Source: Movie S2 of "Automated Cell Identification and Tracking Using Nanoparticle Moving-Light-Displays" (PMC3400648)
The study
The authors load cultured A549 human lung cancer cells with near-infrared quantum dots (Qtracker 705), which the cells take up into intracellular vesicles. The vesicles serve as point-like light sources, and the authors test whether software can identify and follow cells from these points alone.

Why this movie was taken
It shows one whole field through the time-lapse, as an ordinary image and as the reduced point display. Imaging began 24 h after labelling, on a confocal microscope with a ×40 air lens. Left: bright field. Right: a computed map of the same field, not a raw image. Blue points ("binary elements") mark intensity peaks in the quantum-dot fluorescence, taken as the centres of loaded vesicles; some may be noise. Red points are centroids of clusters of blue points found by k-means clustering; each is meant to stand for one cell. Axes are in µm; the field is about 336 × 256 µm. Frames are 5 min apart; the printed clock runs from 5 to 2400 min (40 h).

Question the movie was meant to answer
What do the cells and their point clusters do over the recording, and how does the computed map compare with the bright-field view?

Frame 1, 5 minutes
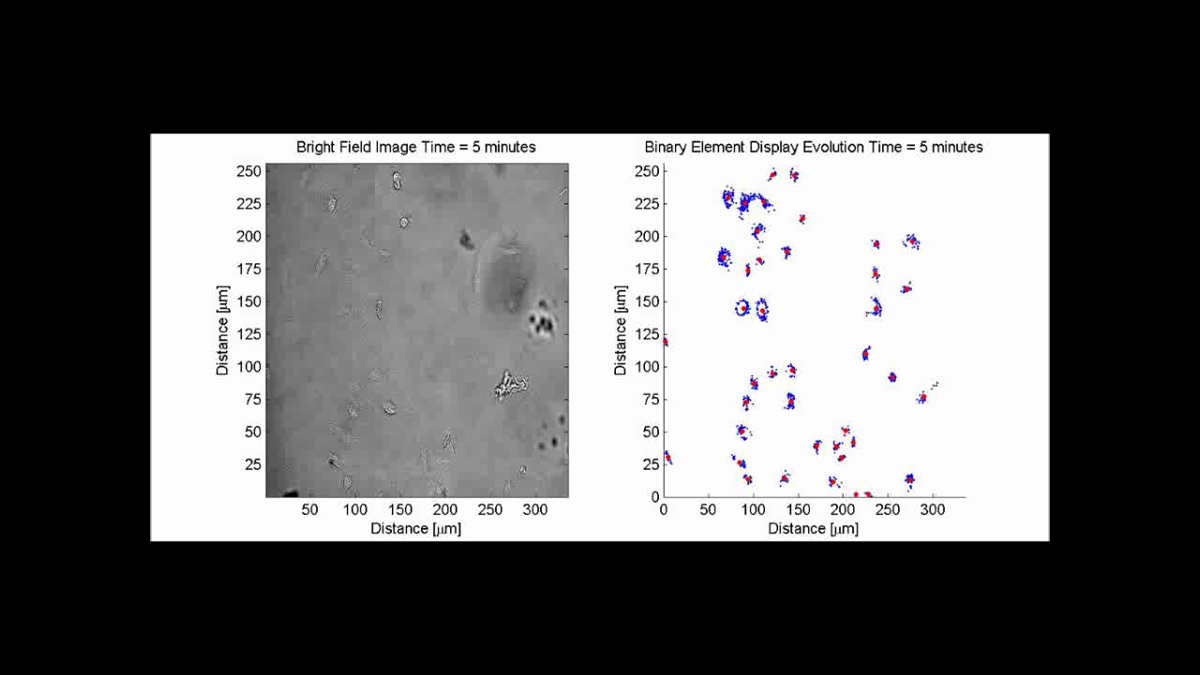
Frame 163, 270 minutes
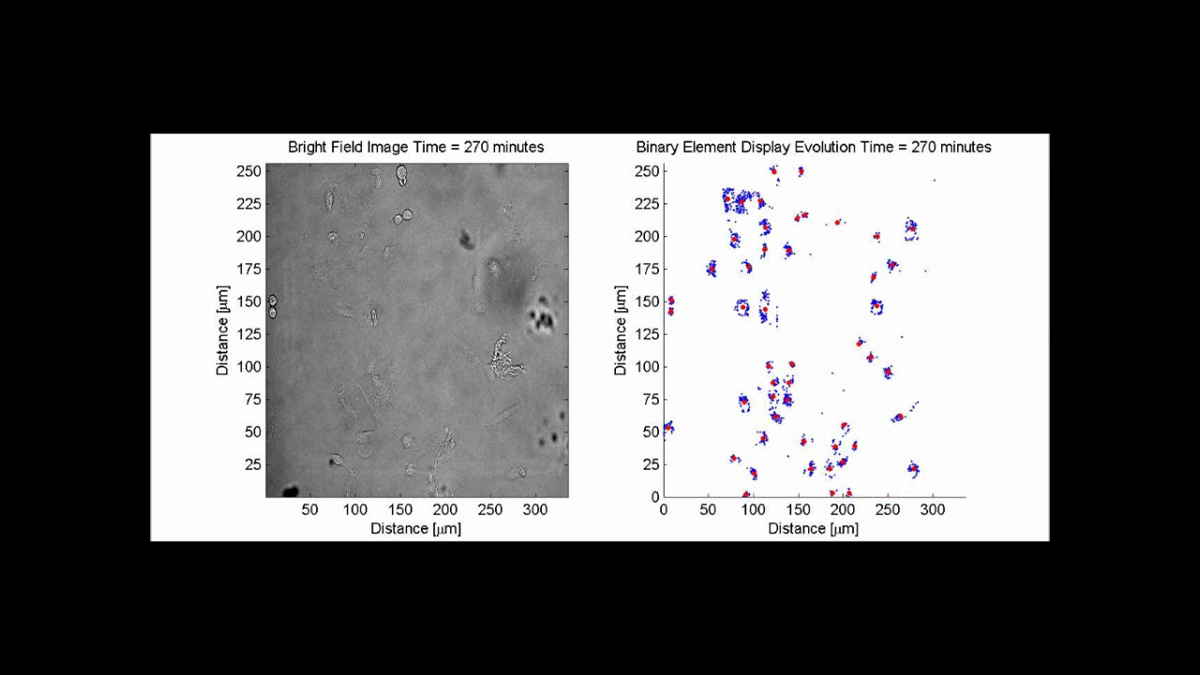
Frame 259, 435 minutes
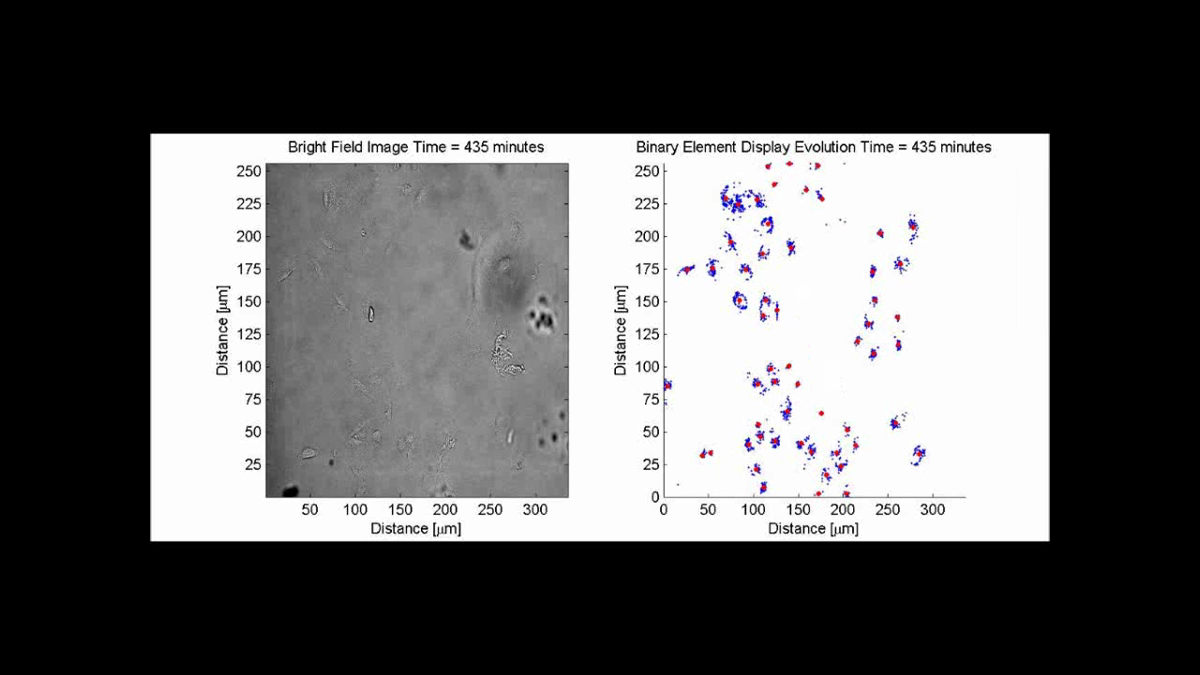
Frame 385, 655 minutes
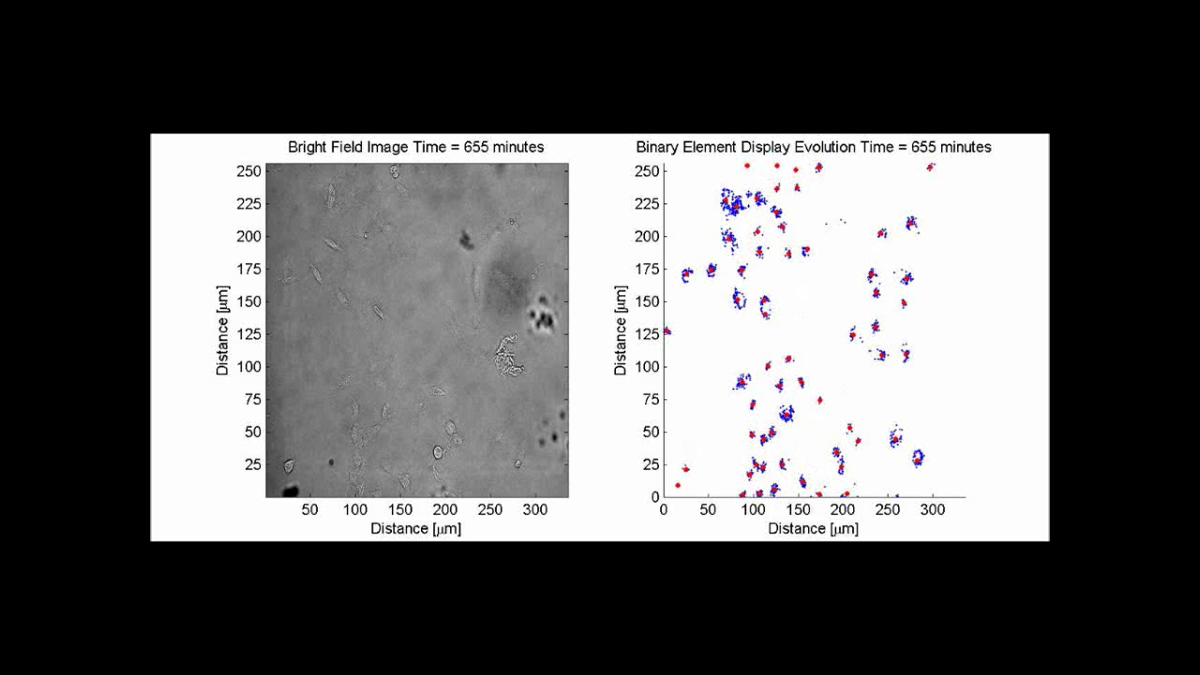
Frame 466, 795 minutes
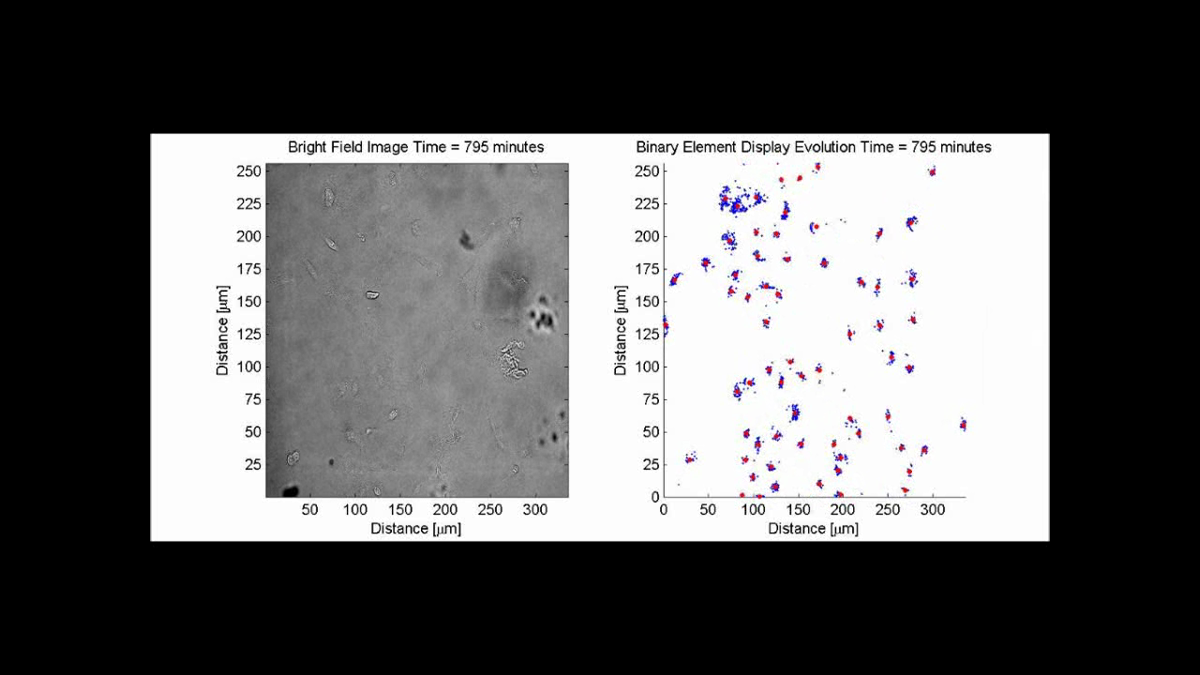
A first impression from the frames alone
A heavily loaded, oversized vesicle assembly incorporates a neighbouring cluster and never visibly divides in 40 h. Seen: at 5 min there is an arc with two centroids and a separate cluster beside it. By about 1160 min they form one ring, which persists to 2400 min with several centroids, stays in place and keeps many points while most clusters become sparse. The surrounding population roughly triples over the same period. Inference: one polyploid or senescent giant cell would explain the size, immobility and undiluted label. Fusion or engulfment of a neighbour could explain the joining. Closely packed cells around a clear centre remain possible because bright field shows only a grainy patch.

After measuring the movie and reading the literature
Large undivided cell beside a separable neighbour
One of about 38 starting lung cancer cells in a single field looks unusually large and shows no detected division in 40 hours while cells around it multiply, but the neighbour it seems to absorb is still a separate body at 24 hours and its points are separate again in the paper's 40-hour figure.

What cannot be tested here comes first: there is no nuclear, membrane or senescence stain and no raw stack, so the identity and cause of this object are inference. The claim concerns 1 object in 1 field, among 38 cells marked by hand at the start.

A label held in lysosomes is shared out when a cell divides, so keeping all the points suggests no division. The upper-left assembly does roughly this. Its summed point signal is 350 units early and 334 late, while signal per centroid elsewhere halves (44 to 22) and centroids rise from 41 to about 132. It is 1.4 times as rich as the next densest place at first and 2.9 times late on. It hardly moves, and its radius never falls more than 18% in an hour, against 59% and 63% in two dividing cells. Three results weaken this. Two other control cells gave only 34% and 26%. A moving window shows a 16% loss. Total signal in the field rises by more than half, so the signal is not a strict measure of label. No division detected is therefore the right wording.

The incorporation of a neighbour is not supported. Thick markers make touching clusters look merged. Averaged frames show the neighbour as its own loop again at about 1240-1480 min, after the stated joining. Clear centres number two at 1299-1468 min, one at about 2000 min, and two again at 2310 min after gap closing. The paper's sharper images are more telling. In Fig. S1 at 0 h the neighbour has its own margin, and the arc lies in one wide sheet. At 24 h the neighbour is still a distinct oval body. In Fig. 2C, at 40 h, a left strip of points stands apart from a C-shaped ring. That panel matches the last movie frames best, within about an hour. That the strip is the same neighbour, undivided, is likely but was not measured separately.

The simplest account is a large cell without detected division, pressed against a smaller one. Two or more cells sharing a clear area remain possible, since the authors mark two in the arc. The three to five centroids are no guide, because the clustering adds one whenever mean separation exceeds 15 µm.

The paper plots the object in Figs 2, 5 and S1, and I saw no comment on it. Non-dividing, dye-retaining giant A549 cells are known after staurosporine (PMC6199859). This is at most one unmarked, untreated example of a known kind.

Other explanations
1. The arc is two or more cells round a shared clear area (about 20%). For: two manual centroids, an inward spoke of points late on. Against: no border in Fig. S1 at 0 h, no dispersal in 40 h although the line doubles in about 22-23 h.
2. Fusion or engulfment of the neighbour (about 7%). For: the whole assembly rounds up (x spread 15 to 9 µm by about 1900 min), the neighbour becomes indistinct after about 1400 min, one clear centre at about 2000 min. Against: separate bodies at 24 h, two clear centres at 2310 min, separate strip in Fig. 2C.
3. A division hidden by overlap, most likely of the neighbour (about 5%; it would leave the large cell unchanged). For: two centroids in the late strip, and an imperfect contraction control. Against: roughly level ink, and the centroid splitting rule explains extra centroids.
4. Immobile debris or a dead cell holding label (about 3%). Against: the ring keeps reshaping, and bright field shows a spread sheet.
5. Display or clustering artefact: very unlikely for the ring, since blue points precede clustering, but likely for the number of centroids and for the closed gap in the movie, where markers are thick and compressed.

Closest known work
Nearest opened: PMC6199859 (passages only). Staurosporine makes A549 giant cells that are flat, polynucleated and non-dividing and keep a dye that dividing cells dilute. Same: cell line, large size, no division, kept label. Differs: drug-induced with nuclei and DNA content measured; here no such treatment, one object, no markers. It reports polynucleated giants in treated but not untreated cultures. Left as new: only one unmarked possible example in an untreated culture. PMC9101266, PMC9957731 and PMC8435787 (abstract openings only): dormant polyploid giants after irradiation in A549, and routes to giant cells including fusion. PMC3742022 (abstract opening only): Qtracker dots distributed randomly among daughters. PMC3400648 (source, opened) already uses label dilution by division.

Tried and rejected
Joining at about 1160 min: rejected, as two loops reappear and two bodies exist at 24 h. Centroid number as a cell count: rejected because of the 15 µm splitting rule. Connected components as a test of fusion: unhelpful, since thick markers join the clusters in the first hours; clear centres were used, though they depend on marker size and closing. Keyword search of the source gave no match for any term and is not used as evidence. Two scripts failed for memory and were rerun. Other literature searches gave nothing closer.

